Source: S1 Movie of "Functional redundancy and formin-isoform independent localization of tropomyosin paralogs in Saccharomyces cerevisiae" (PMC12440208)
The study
The authors make fluorescent fusions of the Saccharomyces cerevisiae tropomyosins Tpm1 and Tpm2, which are actin-binding proteins, test how well the fusions work, and use them to study where each protein goes and what it does in living cells.

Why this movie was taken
It is part of the basic description of the Tpm1 probe. Living yeast cells (wild type, according to the matching figure) express Tpm1 joined to mNeonGreen through a 40-amino-acid linker, with an extra Ala-Ser dipeptide intended to make up for missing N-terminal acetylation (caption: mNeonGreen-ASTpm1; label in the frames: mNeonGreen-amTpm1). The only signal is this fusion, apparently shown in inverted grey, so darker means more protein. Three panels side by side show, by the caption's order, a small-, a medium- and a large-budded cell, with parts of neighbouring cells. Spinning-disk confocal z-stacks, deconvolved. The printed clock runs from 0 to 14 min over 15 frames, so about 1 min apart. Scale bar 3 µm.

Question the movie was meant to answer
Where is tagged Tpm1 in cells with buds of different sizes, and does its distribution change over time?

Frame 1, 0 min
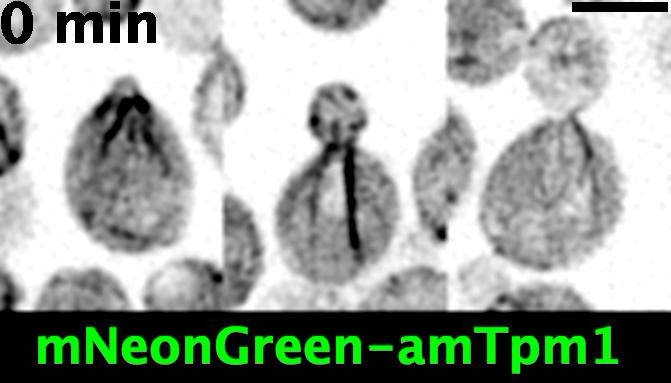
Each yeast cell feeds its bud along actin cables, bundles of filaments that other work shows are built by formins: Bni1 in the bud and Bnr1 at the neck on the mother side. Tropomyosin binds end to end along these filaments, stabilising them and favouring myosin V, which carries secretory vesicles and organelles toward the bud. Arp2/3-built endocytic patches carry less of it, but a similar mNeonGreen-Tpm1 with a 40-amino-acid linker was also seen in patches (PMC9592052). Tpm1 normally needs N-terminal acetylation to bind actin well, so the added Ala-Ser tests whether a tagged copy can still decorate cables, and the movie asks how that decoration varies with bud size and time.

Here Tpm1 is strongly polarised in the small-budded cell, where thick cables fan back into the mother from the base of the tiny bud, as expected when growth is focused there. The medium-budded cell has one heavily decorated cable running from the neck through most of the mother, probably a bundle of many filaments, with a weaker partner across a paler region that may be a vacuole. Its bud holds short cables and cortical foci; the foci could be cable ends or patches. The large-budded cell shows mainly one thin cable from the neck and little structure in the bud, probably reflecting weakened polarity. All three retain a diffuse cytoplasmic signal, probably unbound Tpm1 plus unresolved filaments.

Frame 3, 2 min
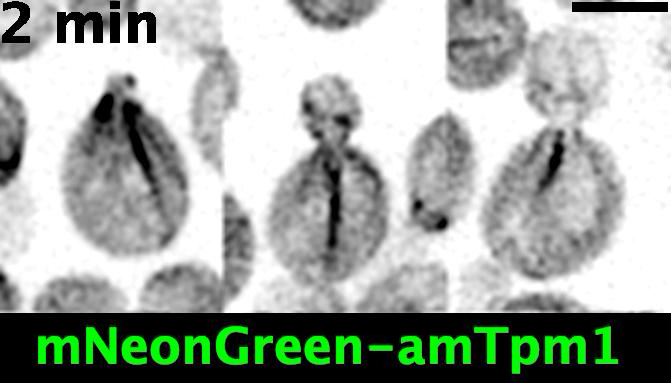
Tpm1-decorated cables are remodelled within a minute while their origin at the bud neck stays put. In the medium-budded mother, the long cable is gone at 1 min, leaving short cables at the neck, and a new one spans most of the mother by 2 min. The large-budded mother loses its thin cable, then shows a shorter, thicker one from the neck, so its sparse start was partly a passing state and weak evidence for weakened polarity. In the small-budded cell, the fan becomes two long cables along opposite sides of the mother, then one long cable and a stub.

Formins held at the neck, probably Bnr1, would keep feeding new filaments as older ones are severed, for example by cofilin. Other work puts cable extension at several tenths of a micrometre per second, so one could regrow between frames. Sideways movement or a change in focus could explain some losses. Tpm1 evidently decorates cables without freezing them.

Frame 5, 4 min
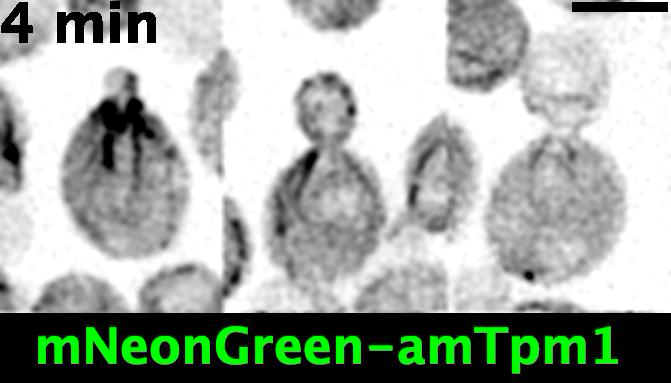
The three cells keep replacing their Tpm1 cables, but the amount they rebuild differs. The small-budded mother has strong cables at every time point: two long ones run along opposite sides at 3 min, then a dense cluster at the bud base with several short cables behind it at 4 min. Many filaments are probably starting at the neck together, before most have extended.

The medium-budded mother loses its axial cable by 3 min, when Tpm1 is concentrated on one side of the bud cortex, perhaps on short Bni1-built filaments. By 4 min a new bundle leaves one side of the neck and splits along a pale compartment, probably the vacuole. Formins spread around the neck ring could explain this changing route, though sideways movement is possible.

The large-budded mother has almost no cable at 3 min and only faint strands from the neck at 4 min, plus an unexplained focus at its far cortex. This again favours weaker cable assembly there, although one cell cannot establish a stage effect.

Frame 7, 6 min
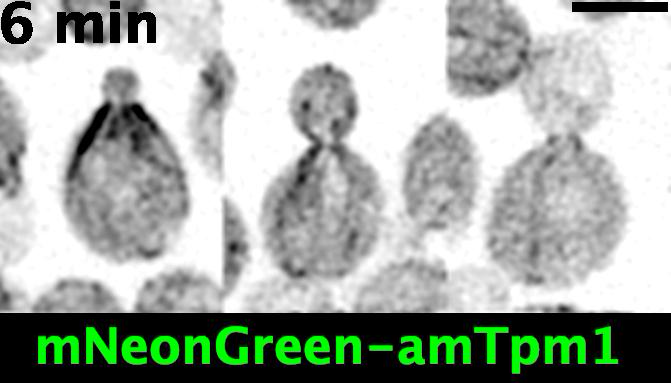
The small-budded cell turns the cluster of Tpm1 at its bud base into long cables. By 5 min one runs far down the side of the mother, and Tpm1 on the opposite side continues through the neck into the bud. By 6 min a thick bundle follows one flank of the mother, with shorter cables beside it, while the bud holds only diffuse signal. This fits the idea that filaments started together and then extended, though cables rearranging or changing focus could look similar.

The medium-budded mother keeps a cable along the same flank from 4 to 6 min. Further strands follow that flank almost to her far end at 5 min, and at 6 min the cable stands out from the cytoplasm about as well as it did at 4. A route can therefore outlast several one-minute intervals, probably because filaments are replaced within it. Her bud again gathers Tpm1 at the cortex at 5 min, then returns to scattered foci, suggesting bursts of assembly there.

The large-budded mother still builds only faint, short strands at the neck. Its far cortical focus is gone by 5 min, so it was transient.

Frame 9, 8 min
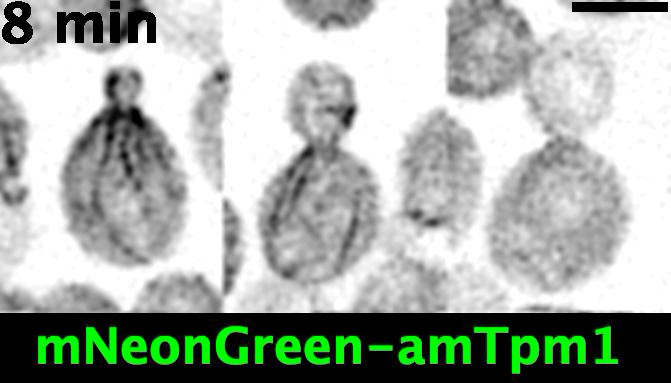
The small-budded cell keeps assembling Tpm1 cables at its neck but changes how they are bundled. The single heavy bundle of 6 min gives way by 7 min to similarly thick bundles on both flanks, then by 8 min many thinner cables fan into the mother and one curves to her far end. Formins around the neck ring probably stay active while filaments regroup, so fewer thick bundles need not mean less actin. The bud also regains Tpm1, first at the neck and then along one side of its cortex.

The medium-budded cell builds a thick Tpm1 bundle from the neck along one side of its bud at 7 min; by 8 min it has shrunk to a cortical focus. This repeated enrichment strengthens the case for bursts of bud assembly, probably through Bni1. Its mother keeps cable along the flank used since 4 min: a thinner strand toward her far end at 7 min, then two parallel cables at 8, joined by another on the opposite side. That route has now persisted through about four minutes of turnover.

The large-budded cell briefly shows a strand running from the neck into the bud, then almost only diffuse signal. It can still form cables, but few persist.

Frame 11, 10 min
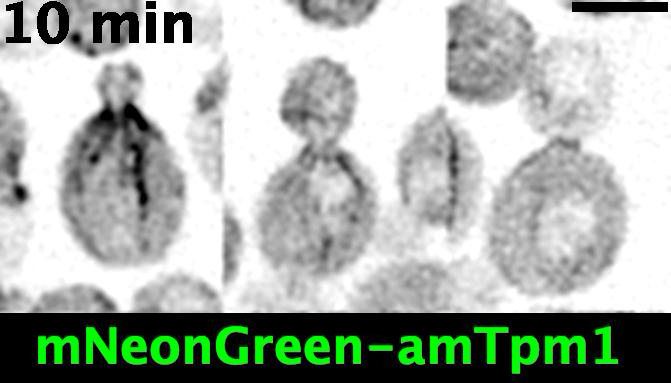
The small-budded cell gathers its fan of Tpm1 cables into fewer, heavier bundles. At 9 min Tpm1 is dense on both sides of the neck, with long cables running back from each side. By 10 min one thick, beaded bundle dominates the mother while the opposite side keeps only shorter cables. The paired sites fit formins around a neck ring seen edge-on. The beading probably reflects uneven filament number or Tpm1 coverage. Bud structures fade to mostly diffuse signal.

The medium-budded mother still has one cable on her long-used flank at 9 min, with weaker ones on the other side. By 10 min the old route has nearly faded and the opposite cable, bordering a pale compartment that is probably the vacuole, is the clearest. In the bud, the focus of 8 min is replaced at 9 min by a strong one on the opposite cortex near the neck, which then weakens. Bud assembly seems to switch sites, although a focus travelling between frames, or an endocytic patch, is possible.

The large-budded cell shows a short forked Tpm1 structure near its far pole at 9 min, just inside the cortex and probably a brief cable fragment. A small Tpm1 band then spans the neck at 10 min, about 1 µm wide. This could be short cables or early recruitment for cytokinesis; one frame cannot decide.

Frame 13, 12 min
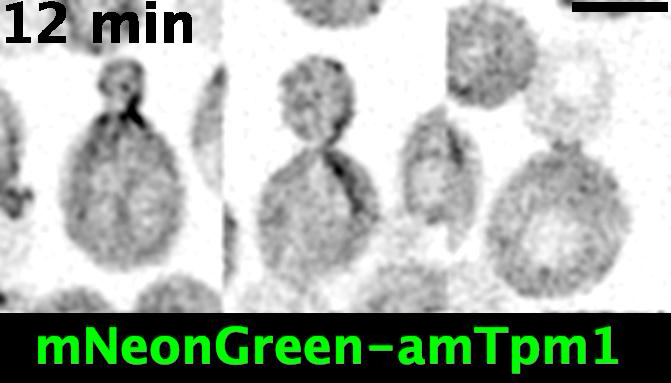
The small-budded cell loses its long Tpm1 cables but keeps assembling at the neck. The beaded bundle is gone by 11 min, leaving short, thick cables converging on the bud base. By 12 min these have shrunk to a dense bent bundle that runs from one side of the mother's neck into the bud, where Tpm1 also returns to a focus and the cortex. Even this strongly polarised mother can therefore briefly lack long cables, probably when disassembly outpaces extension.

The medium-budded cell shifts from two thin flanking cables to one thick bundle on the flank that became dominant at 10 min, with Tpm1 on the same side of the bud near the neck. Mother and bud assembly may be locally coordinated, or this may be coincidence.

The large-budded cell's neck band intensifies at 11 min, from about 2 to 3 times the cytoplasmic level, and resolves into two foci at opposite edges of the neck, nearly 1 µm across together. That is how an actin ring seen edge-on should look, so a forming cytokinetic ring is now more likely than stray short cables. By 12 min the signal has largely faded and is too faint to show whether it narrowed. A patchy early ring, or a ring briefly out of focus, would fit; paired cable ends remain possible.

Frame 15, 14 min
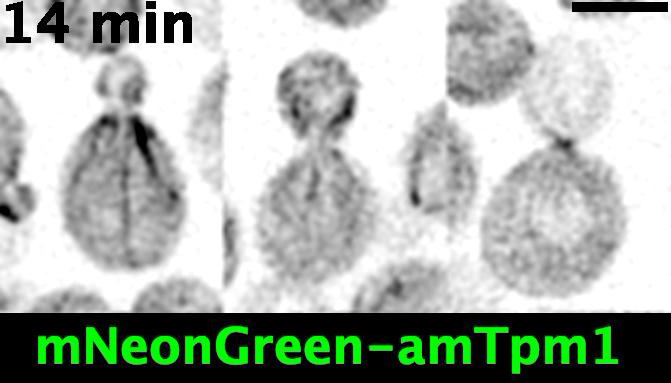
The large-budded cell's neck band now looks still more like a cytokinetic actin ring. Tpm1 returns across the neck as two adjoining foci at 13 min, then draws into one denser spot about 0.15 µm narrower at 14 min, while the mother has almost no cables. In other work GFP-Tpm1 reaches the division site about when fast ring constriction starts, at about 0.18 µm per minute (PMC7773586), and the ring's main formin, Bni1, replaces Bnr1 there in telophase (PMC4884668). This may therefore be early closure, with assembly redirected from cables to the ring. One narrowing step and no ring marker leave tilt or clustered short cables possible.

The small-budded mother recovers quickly from its cable loss. Thick stubs flank the neck at 13 min, and by 14 min one has lengthened down its flank, as expected of outward extension from neck formins. A thin midline line looks different: at 13 min it is visible only in the far half of the mother, between two pale compartments, and at 14 min it runs most of her length. It may be an older cable coming into view, or cytoplasm squeezed between vacuole lobes, rather than new growth from the neck.

The medium-budded mother loses its thick bundle by 13 min and keeps short strands, while its bud regains cortical Tpm1 on both sides near the neck. Mother and bud assembly are thus not tightly coupled.

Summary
Budding yeast feeds its bud along actin cables that formins build and Tpm1 coats. Here the coated cables remain dynamic: most long cables change within one to a few minutes, although one route lasts about five, while assembly stays focused at the neck.

The small-budded mother has the strongest array: a fan at 0 min, a dense neck cluster at 4, long cables at 5-6, many thin ones at 8 and one dominant bundle at 10. It briefly has no clear long cables at 12, then extends one from the neck by 14. The medium-budded mother replaces axial cables (0 and 2 min) with cable along one flank (4-9), shifts to the other flank (10-12, thickest at 12) and ends with short strands (14), while its bud gathers Tpm1 at shifting cortical sites. Both buds enlarge throughout. The large-budded cell has few cables after 2 min; Tpm1 spans its neck at 10, forms paired foci at 11 and 13, and condenses there at 14.

Neck formins and severing factors probably drive this turnover, but neither was imaged.

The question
The movie answers this partly. It clearly shows that tagged Tpm1 decorates cables running from the neck into the mother, sits in short structures and cortical foci in buds, and also remains diffuse. It also clearly changes over time: compare 0, 4, 8, 10 and 14 min in the small- and medium-budded cells.

The bud-size comparison is weaker. Cables are strongest in the small-budded mother, variable in the medium and sparse in the large, where Tpm1 ends concentrated at the neck (14 min). One cell per stage cannot separate stage from cell-to-cell variation. Cytoplasmic signal falls by about a quarter over the movie, probably by bleaching, so late thin cables are harder to see. One-minute sampling cannot follow individual filaments, and without an untagged comparison, normal Tpm1 function is not tested.

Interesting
The large-budded cell's neck signal appears, fades and returns, then narrows by about 0.15 µm in the last minute (10-14 min). The paired foci resemble a cytokinetic ring seen edge-on, and the Tpm2 movie's large-budded cell shows similar foci merging before the cells separate. I am confident that Tpm1 concentrates at the neck and moderately confident that it joins a ring; constriction rests on one step. Co-imaging Myo1 and a spindle marker, with faster sampling, would test this.

The medium-sized bud enriches Tpm1 at one cortical site, then another (1, 3, 5, 7-9, 12 and 14 min). Bni1 activity may occur in bursts that redirect growth, or some foci may be endocytic patches, where tagged Tpm1 has been seen (PMC9592052). The switching is clear; its cause is a guess. Imaging Bni1, a patch marker and secretory vesicles together, then repeating without Bni1, would test it.

The large bud has paler diffuse signal than its mother, and the gap widens from about 0.7 of the mother's level at 0 min to about 0.2 at 11-12. The daughter may hold less free Tpm1, or its vacuole or focal position may lower the signal. Confidence is low. Comparing whole-volume Tpm1 with a free cytosolic fluorophore and a vacuole marker would distinguish these.

